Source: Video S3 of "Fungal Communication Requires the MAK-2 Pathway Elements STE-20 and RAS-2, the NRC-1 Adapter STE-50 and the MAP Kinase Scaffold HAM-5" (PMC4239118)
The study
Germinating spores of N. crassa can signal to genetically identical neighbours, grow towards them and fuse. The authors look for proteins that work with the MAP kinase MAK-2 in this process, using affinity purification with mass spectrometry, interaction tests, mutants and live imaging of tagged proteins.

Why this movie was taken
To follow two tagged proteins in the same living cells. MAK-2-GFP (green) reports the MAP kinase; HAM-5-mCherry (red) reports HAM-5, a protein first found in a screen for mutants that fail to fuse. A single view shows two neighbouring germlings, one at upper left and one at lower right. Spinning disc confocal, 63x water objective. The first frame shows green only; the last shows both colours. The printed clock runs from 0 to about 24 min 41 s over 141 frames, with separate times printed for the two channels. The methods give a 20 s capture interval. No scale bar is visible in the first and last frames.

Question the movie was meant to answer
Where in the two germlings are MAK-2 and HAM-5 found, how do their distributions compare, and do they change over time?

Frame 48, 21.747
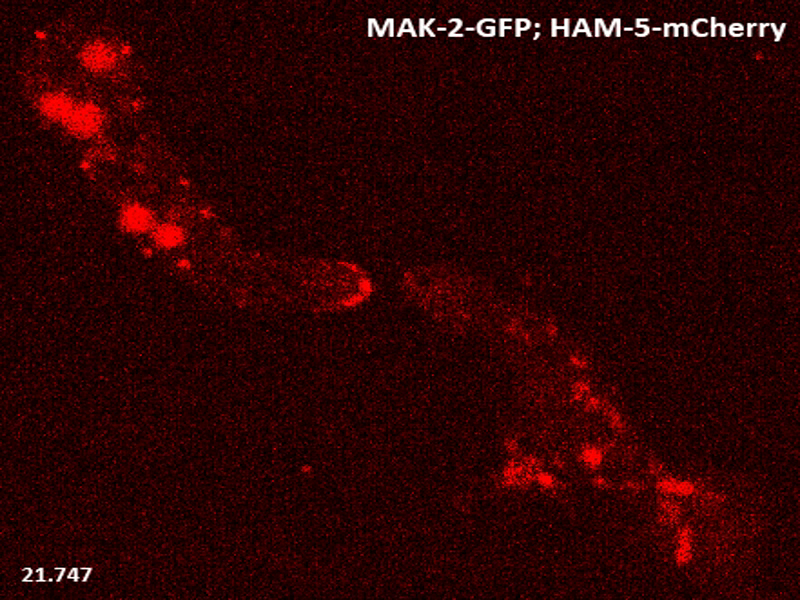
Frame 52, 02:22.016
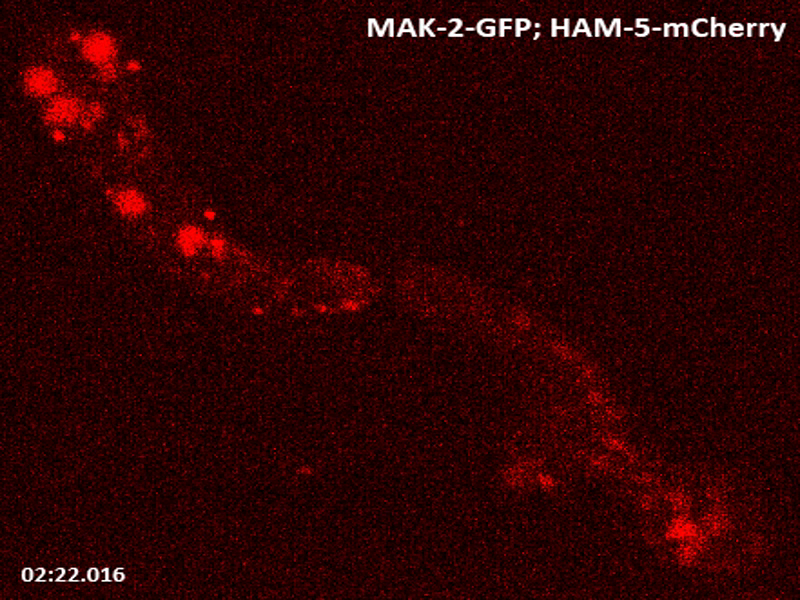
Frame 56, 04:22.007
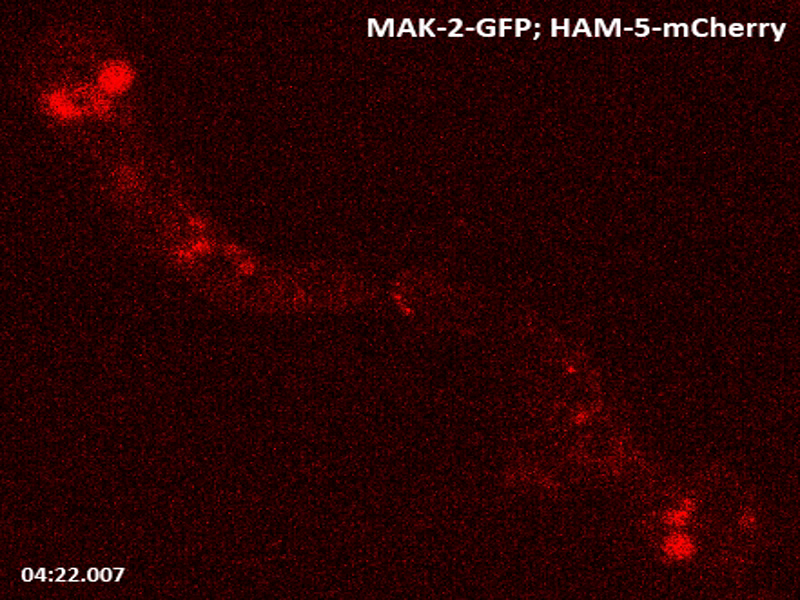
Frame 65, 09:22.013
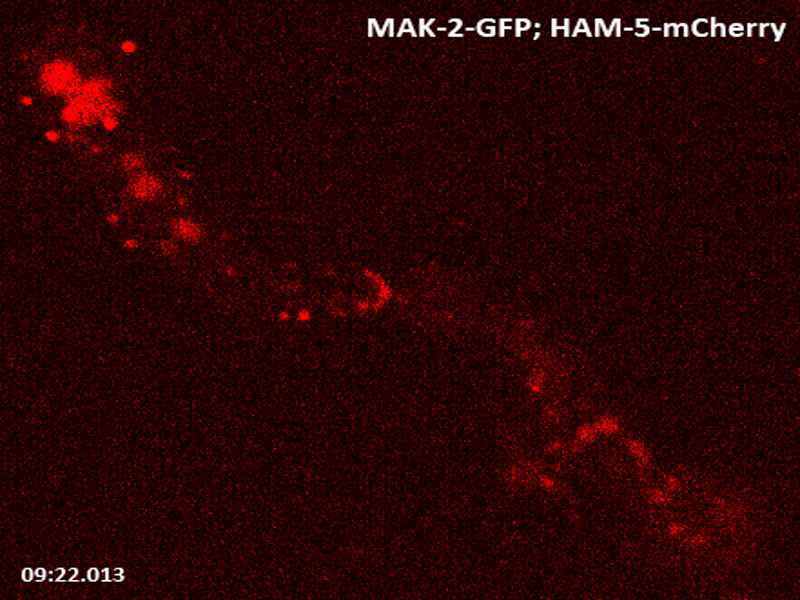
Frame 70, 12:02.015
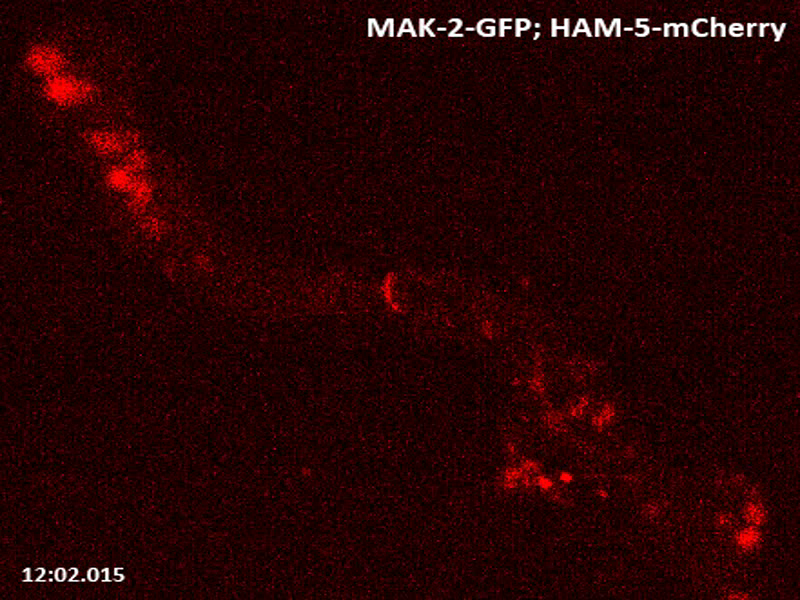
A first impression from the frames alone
Cytoplasmic HAM-5 empties and refills with each turn far more deeply than cytoplasmic MAK-2. Seen: the upper-left tube's HAM-5 haze is low when that cell has its crescent and puncta (about 9:22, 15:42) and returns when they are gone (5:02, 12:02, 18:22). The partner shows the opposite trend. In the overlay the same tube looks nearly pure MAK-2 in its own turn and mixed in the off phase, while its MAK-2 haze stays strong. Inference: most HAM-5 may be drawn into assemblies while MAK-2 is in excess, so HAM-5 could limit assembly and set the size of each turn. It is unclear whether the visible puncta and crescent account for all the lost haze. Some HAM-5 could be in membrane sheets or complexes too small to resolve, or be degraded and resynthesised. Early focus drift affects the partner more than the upper-left cell.

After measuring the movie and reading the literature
Scaffold HAM-5 leaves the cytoplasm, MAK-2 mostly stays
In the one well-focused cell, the diffuse pool of the scaffold HAM-5 fell each time the cell took its turn in the fusion dialogue, while the diffuse pool of its partner kinase MAK-2 changed much less.

Limits first. The contrast between the two proteins is clear in 1 of 2 cells of the only two-protein movie. The experiments that would show HAM-5 to be limiting (dose change, photoconversion, whole-cell stacks) cannot be run here.

Two germlings take turns. In its own turn a cell gathers MAK-2 and the scaffold HAM-5 at its tip and in puncta. The first reader saw diffuse HAM-5 empty and refill each turn while diffuse MAK-2 hardly changed.

In the upper-left cell this is there. HAM-5 haze in the distal tube moves the predicted way in 6 of 6 phase changes, clearly in 5 of 6. In 3 of 3 later own turns it falls to 48, 82 and 62% of its off level, against 90, 97 and 87% for the dimmest MAK-2 pixels, which should avoid nuclei. Trend-corrected off/on is 1.54 for HAM-5 and 0.99 for MAK-2, and focus does not explain it. The middle turn is shallow. The partner agrees weakly at its tip end in 2 of 2 turns and not in its mid-tube; its focus is poor.

The HAM-5 half repeats: haze is lower at the puncta peak in 9 of 9 bracketed turns, 4 of 4 cells, in Videos S2 and S4. Haze falls to 41-82% while total cell signal stays at 83-117%. The total is lower in 4 of 9 turns, notably 2 of 2 in one S2 cell, where bright spots saturate. Redistribution therefore accounts for much of the loss, but a minor unseen or lost share is open. MAK-2 also becomes more concentrated in nuclei during the own turn, another destination that could hide some cytosolic loss.

The source already reports the first half: the Figure 3A legend says diffuse HAM-5 decreased as puncta formed. Figure 3B notes nuclear MAK-2 in this movie, and Figure S4A shows MAK-2 haze persisting. Its companion paper, PMC4238974, describes more dispersed HAM-5 in the partner and whole-cell assembly and disassembly. PMC3447951 argues that kinase complexes need not be equimolar. What is left is a measured contrast in one cell.

Seen: HAM-5 haze cycles opposite to assemblies; MAK-2 haze cycles much less in one cell. Inferred: HAM-5 is redistributed rather than remade. Untested: that HAM-5 supply sets a turn. A large MAK-2 pool would give the same picture, and the tagged proteins come from ccg-1 or gpd-1 promoters; I did not find the S3 genotype in the strain-table passages read. I judge this a real, largely reported redistribution.

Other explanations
1. Focus or drift (5% in the upper-left cell). For: debris signal 64 to 11 to 59. Against: MAK-2 in the same pixels does not follow; covariate leaves 1.53; 9 of 9 turns repeat in S2/S4. For the partner cell it remains open.
2. Loss and resynthesis each turn (10%). For: total falls in 4 of 9 turns, by at most 17%; HAM-5-mCherry goes to vacuoles (Fig 3B). Against: total is level or higher in 5 of 9; haze halves while totals change little. PMC4238974, citing earlier work, says cycloheximide did not disturb MAK-2 oscillation; HAM-5 recovery was not tested.
3. Unresolved or out-of-plane HAM-5 takes a share (35% for a minor share, 10% for most). The 4 lower totals permit a minor share; saturation explains them equally well.
4. MAK-2 is depleted equally in true cytosol but masked by nuclear or out-of-focus light (15-20%). For: nuclear contrast rises in the same turns. Against: the dimmest fifth dips 3-13%, HAM-5 18-52%.
5. MAK-2 over-abundant through expression (40%; compatible with the observation, fatal to a limiting-HAM-5 reading). Fusion proteins were expressed from ccg-1 or gpd-1 promoters (Methods); the exact S3 genotype was not found in the strain-table passages read.
6. Green bleed-through into red (<2%): red haze does not track green.

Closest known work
Nearest: PMC4239118 (source; passages opened): the HAM-5 haze loss itself. Left as new: only the measured contrast with MAK-2, clear in one cell, and the per-turn totals.
PMC4238974 (Jonkers 2014; passages opened): HAM-5-GFP oscillates from cytoplasm to tips; the partner germling has fewer puncta and more dispersed signal; HAM-5/MAK-2 complexes assemble and disassemble through the whole cell on an ~8 min cycle; MAK-2 needs HAM-5 for puncta. Differs: no depletion comparison in the passages read.
PMC3447951 (Dettmann 2012; passages opened): MAK2 is cytosolic and nuclear and oscillates at tips; complexes need not be equimolar. No HAM-5.
PMC13075794 (EOP-1, 2026; passages opened): restates the assembly and disassembly model.
PMC4858782 (Jonkers 2016): tried, not available, so prior statement there is not excluded.

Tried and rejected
- First haze measure kept only 20-60% of pixels; replaced.
- R/G ratio in a check was flattened by a log floor I set; recomputed in a check.
- Haze falling before puncta appear: suggested in S3 at 6-7 min, but the S2 lag peak is zero, so dropped.
- STE-50 comparison: haze and puncta index correlated positively (r = 0.94, 0.92) because the index tracked brightness, uninformative.
- Claim of near-constant HAM-5 totals: narrowed after totals were lower in 4 of 9 turns.
- Partner cell as a second replicate: focus change, and no mid-tube effect.

